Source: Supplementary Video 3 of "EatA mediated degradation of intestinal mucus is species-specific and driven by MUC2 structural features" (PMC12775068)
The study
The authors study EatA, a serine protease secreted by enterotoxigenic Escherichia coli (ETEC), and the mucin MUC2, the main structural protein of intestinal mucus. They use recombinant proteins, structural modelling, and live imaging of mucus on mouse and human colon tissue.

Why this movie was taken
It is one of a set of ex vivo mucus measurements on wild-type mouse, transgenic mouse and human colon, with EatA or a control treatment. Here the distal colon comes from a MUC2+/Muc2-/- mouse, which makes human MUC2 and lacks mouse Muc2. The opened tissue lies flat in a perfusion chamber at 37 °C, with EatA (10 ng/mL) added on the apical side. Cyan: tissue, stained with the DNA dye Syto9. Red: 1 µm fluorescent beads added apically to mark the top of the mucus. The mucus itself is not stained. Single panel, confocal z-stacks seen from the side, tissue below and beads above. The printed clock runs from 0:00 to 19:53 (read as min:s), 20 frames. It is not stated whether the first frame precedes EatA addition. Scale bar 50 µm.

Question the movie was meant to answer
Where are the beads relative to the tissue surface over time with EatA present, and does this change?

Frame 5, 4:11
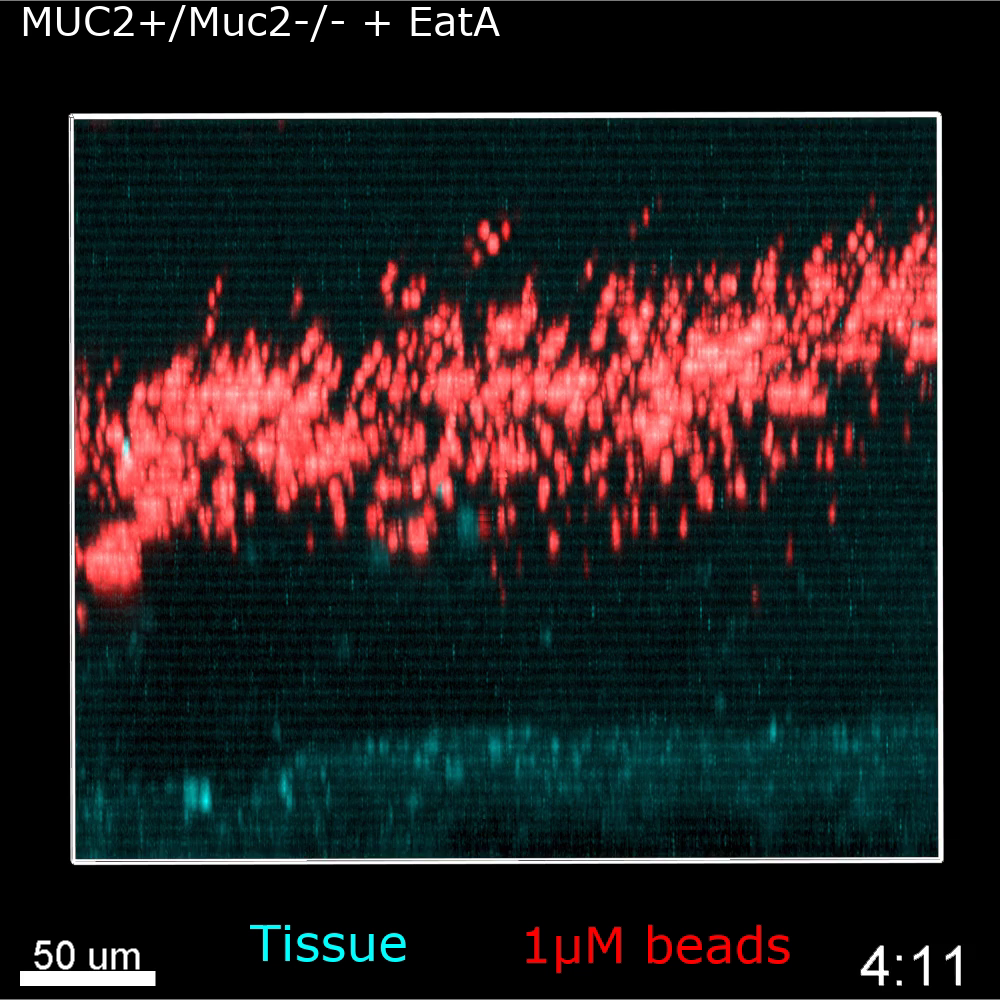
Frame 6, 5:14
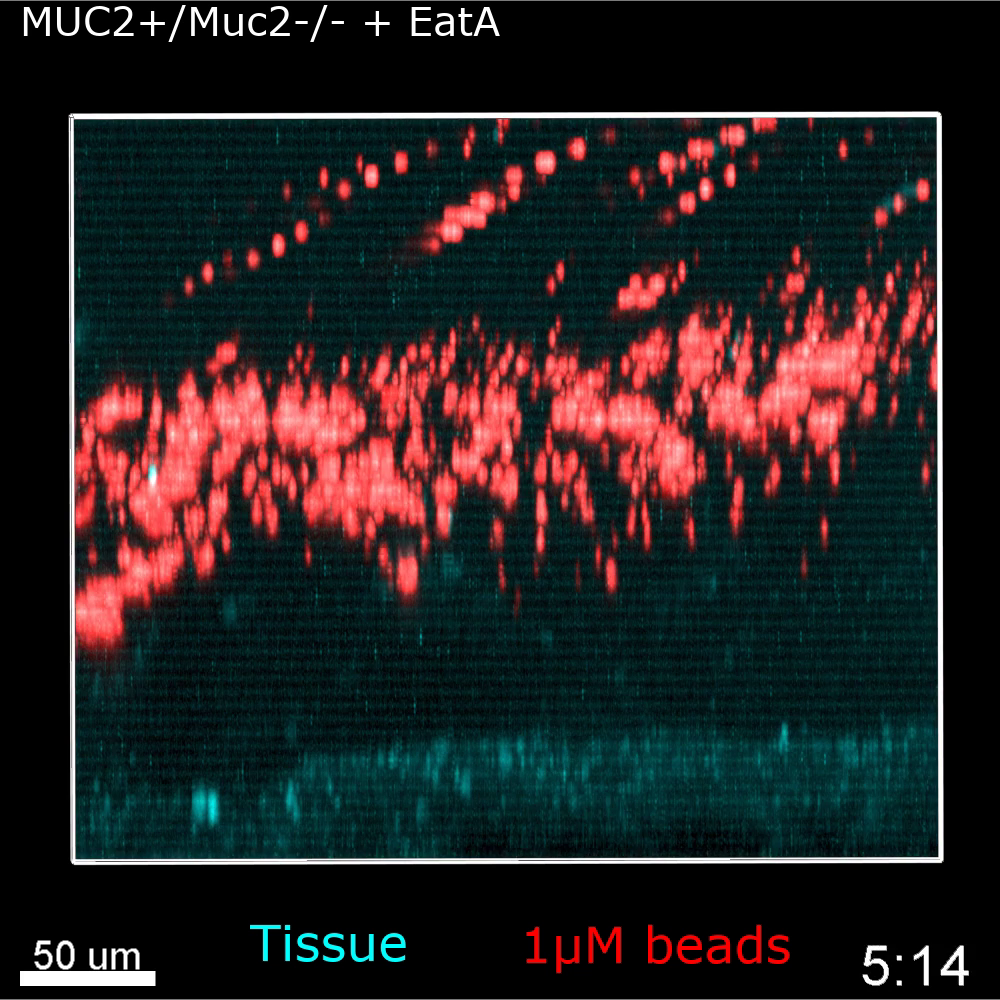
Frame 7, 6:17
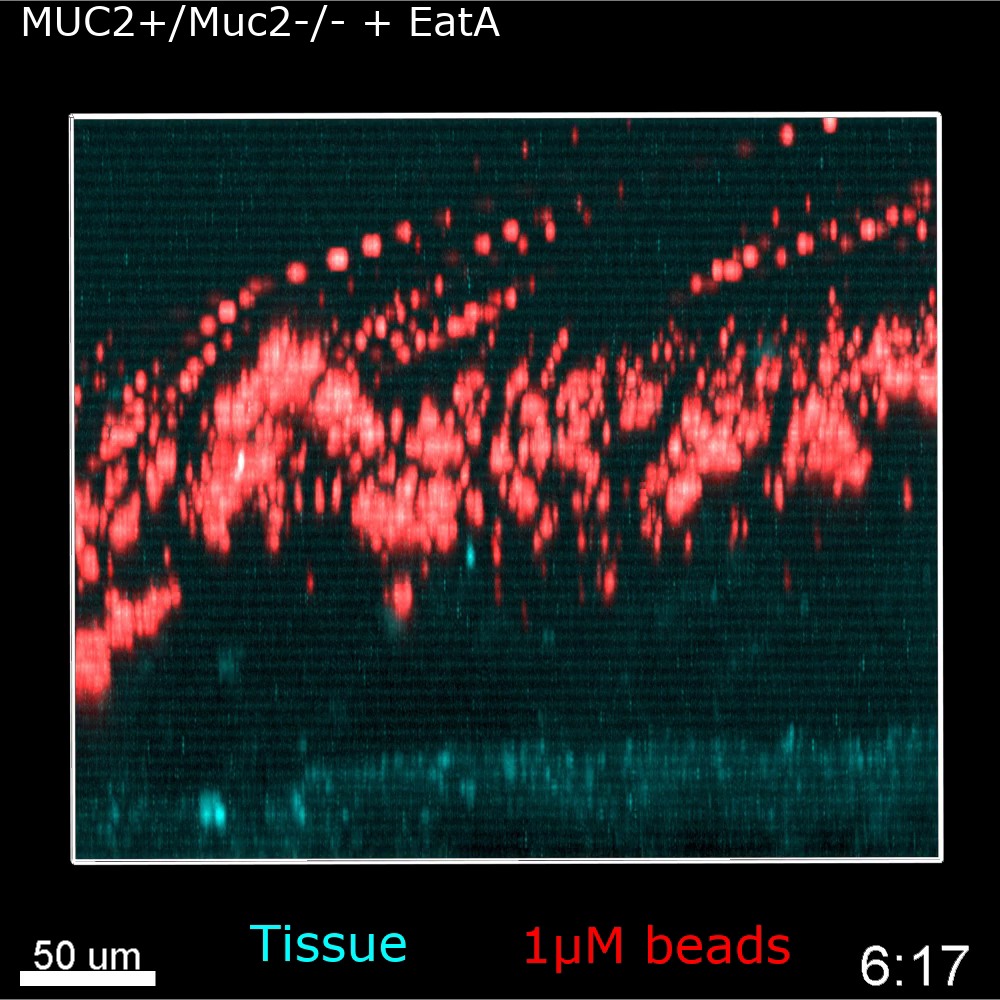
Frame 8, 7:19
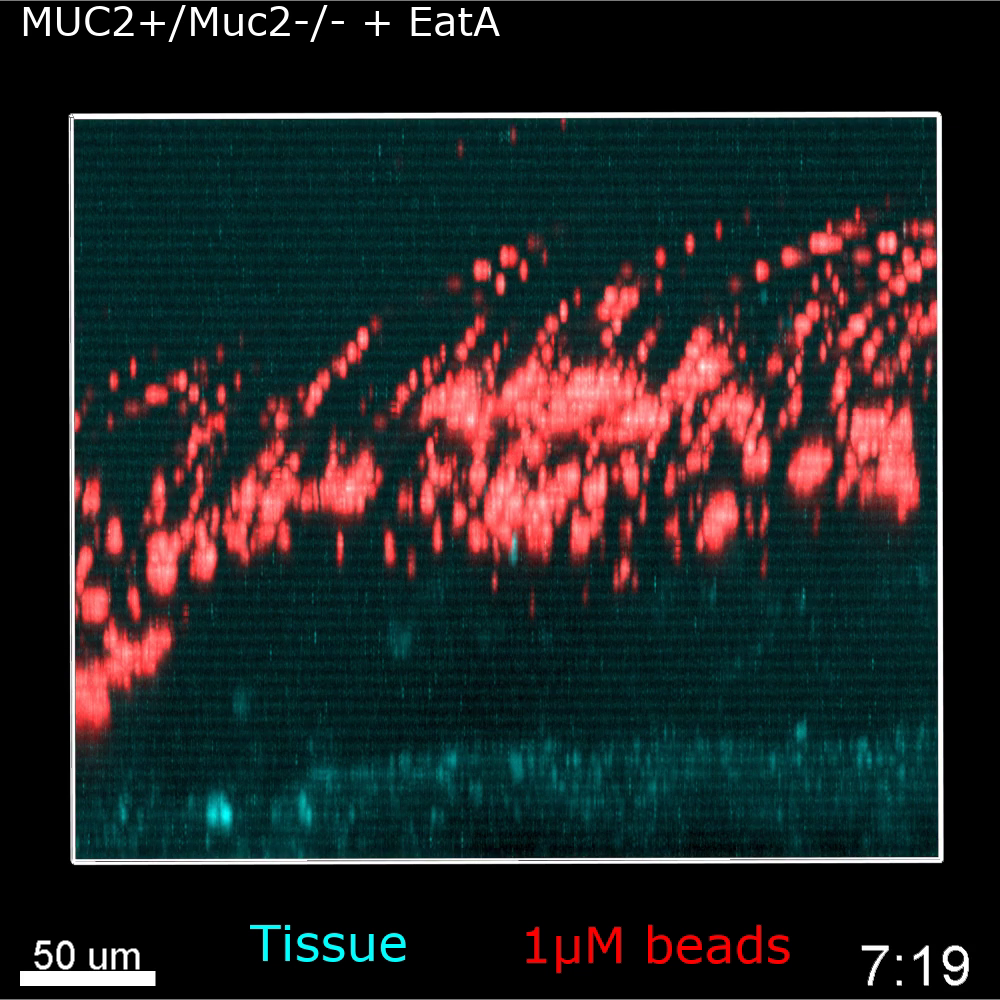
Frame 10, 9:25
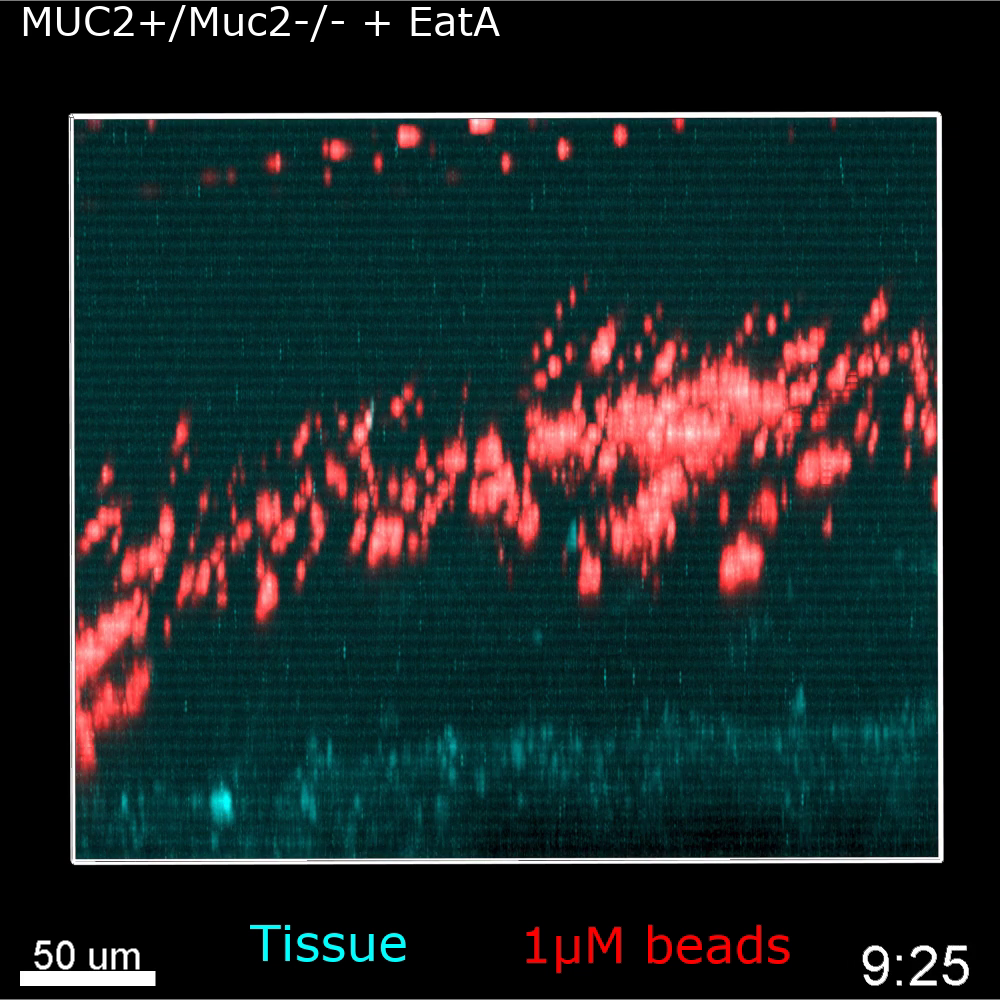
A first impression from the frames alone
The outer mucus may move in slip-stick-slip episodes that coincide with pulses of loose beads. Seen: the Syto9-stained particle in the outer layer moves slowly from 4:11 to 5:14, then about 30 µm sideways by 6:17, when the layer arches and rows of loose beads cross the fluid. The particle in the later dense aggregate is nearly fixed sideways from about 12:34 to 14:39. It then slides a further 30-40 µm by about 17:48 and almost stops by 19:53. Loose beads follow a similar schedule: a pulse around 5:14-7:19, fewer from about 8:22 to 14:39, and a much larger pulse from 15:42. That the two particles belong to the same mucus is not established. Inference: outer MUC2 gel may hold, yield and re-lodge, with each slip shedding material. Steady enzymatic softening alone would predict gradual creep; threshold failure as EatA cuts links, or pulses of flow on weakened gel, would give bursts. The notes describe these movements one by one but not the shared timing.

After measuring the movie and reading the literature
Loosened mucus slides unevenly; bead bursts match poorly
In the one movie of human-type mucus in a mouse colon treated with EatA, pieces of the bead-covered layer slid sideways in uneven steps, but loose-bead numbers did not reliably follow those steps, and the rows of loose beads partly show one drifting bead imaged repeatedly.

The claim needs the mucus to move in shared slips and loose beads to rise with them. The second part did not pass, and the decisive tests (flow log, faster imaging, repeat tissue) cannot be run here.

Uneven sliding is seen in the single EatA-treated MUC2 mouse movie. One stained particle moved 9.7 then 32.5 µm in successive minutes, and nearby blocks went 24-37 µm in the next. A later particle held within about 3 µm for two intervals, slid 39 µm over three, and nearly stopped. A clump beneath it slid less and more evenly, sharing mainly the stop. The tissue landmark was laterally steady in the late phase. Three of three comparable mouse movies lack such sliding after initial settling.

The layer does not slip as one sheet. The left base stayed fixed, and a centre-left clump slid about 17 µm while the right aggregate was almost still. I infer loosened pieces dragged by fluid and held by remaining attachments. That EatA cutting caused it rests on the absence elsewhere, not on a test in this movie.

Loose-bead numbers give a mixed picture. One-plane dots rise modestly early and strongly at frames 17-18. Dots above the gel show no early peak and already rise during the hold. Dots per area of fluid restore part of the early excess. Only the late peak survives every measure. Correlations of slip with dots range from -0.02 to 0.64, none significant, with seven to nine intervals. A link is neither shown nor excluded.

My own argument that late beads came from upstream failed: the left-side excess disappears once fluid area is considered. Their source is unknown, and shedding from the gel stays possible.

The rows mislead as counts. Their dots lie one optical plane apart and lean one way. Asked by a reviewer, the authors explained them as a floating bead caught in several z-scans. A row in the hold advances about 17 µm per plane and one in the late slide about 15 µm, giving no sign of a surge, on very few rows.

The paper reports beads clustering and floating away and plots height only. Supplementary Fig. S3 could not be displayed. Flow-driven mucus dislodgement is published. What remains is a small unreported detail, patchy sideways sliding in one tissue; stick-slip with coupled shedding is not supported.

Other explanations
1. Threshold yielding of one outer gel that sheds beads at each slip (first reader), about 15%. For: particle 2 holds for two intervals then slides 39 µm, and dots peak at frames 17-18; rho 0.46-0.61 for this particle. Against: none of the coefficients is significant; fluid dots rise during the hold; pieces move at different times.
2. Pulses of flow on weakened gel, about 20%. For: late slide and late peak coincide. Against: a clear row in the hold advances 42-50 px per plane (about 17 µm, frame 12) and one at the late slide about 41 px (about 15 µm, frame 16); an early-slide row gave 20.5 µm (frame 7). These three rows show no surge, but heights are unmatched and n is small. Methods give no apical flow rate or pump log.
3. Pure imaging artefact, about 5%. Explains the rows: dots one plane apart, leaning one way. Does not explain clump slides. Merging detected chains lowers the late counts only from 225 to 201 and 209 to 186, and the linker misses rows visible by eye, so the true late rise is smaller than the dot count by an unknown amount.
4. Lateral stage or tissue drift: rejected for frames 13-20 (landmark within 3 px). At frames 5-6 the landmark estimate shifts 9 px (about 3 µm), so particle 1's first step is less secure. Vertical drift is real.

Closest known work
Nearest opened: PMC12775068 (source). Same beads, clustering, floating away, and rows explained; differs in not analysing sideways motion. New beyond it: only the uneven, piece-by-piece sideways sliding, in one tissue.
PMC12397131 (opened by keyword): 1 µm beads track dislodgement of synthetic mucus by flow on a chip at 0.66 µm/s; no protease or tissue, and no stick-slip in the passages read.
PMC5434857 (opened by keyword): StcE protease thins human colon mucus ex vivo; nothing on bead or gel motion in the passages returned.
PMC9060506 (abstract only): airway microdisks whose advance is interrupted by recoil from elastic mucus strands; similar intermittency, different tissue and drive.
PMC5596833 (abstract only): airway mucus bundles lag behind fluid, suggested to be anchored.

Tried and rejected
I first argued that late loose beads came from upstream because 68 of 97 and 64 of 125 lay in the left third. Corrected for fluid area the excess goes: 4.6, 2.4, 3.7 and 4.4, 4.9, 3.8 dots per 1,000 µm² from left to right at frames 17 and 18. Dropped. Template tracking of the early arch and a small middle clump failed, and the aggregate core was unstable. The first Video 4 particle detection was a fixed object of about 1,300 px, probably the box edge; replaced in a check. Block medians in the main movie rest on 4-23 matches. The row linker misses rows visible by eye. Stick-slip searches returned nothing on gut mucus. Tests that cannot be run here: faster imaging, flow log, stopped flow, inactive EatA in this genotype at matched flow.

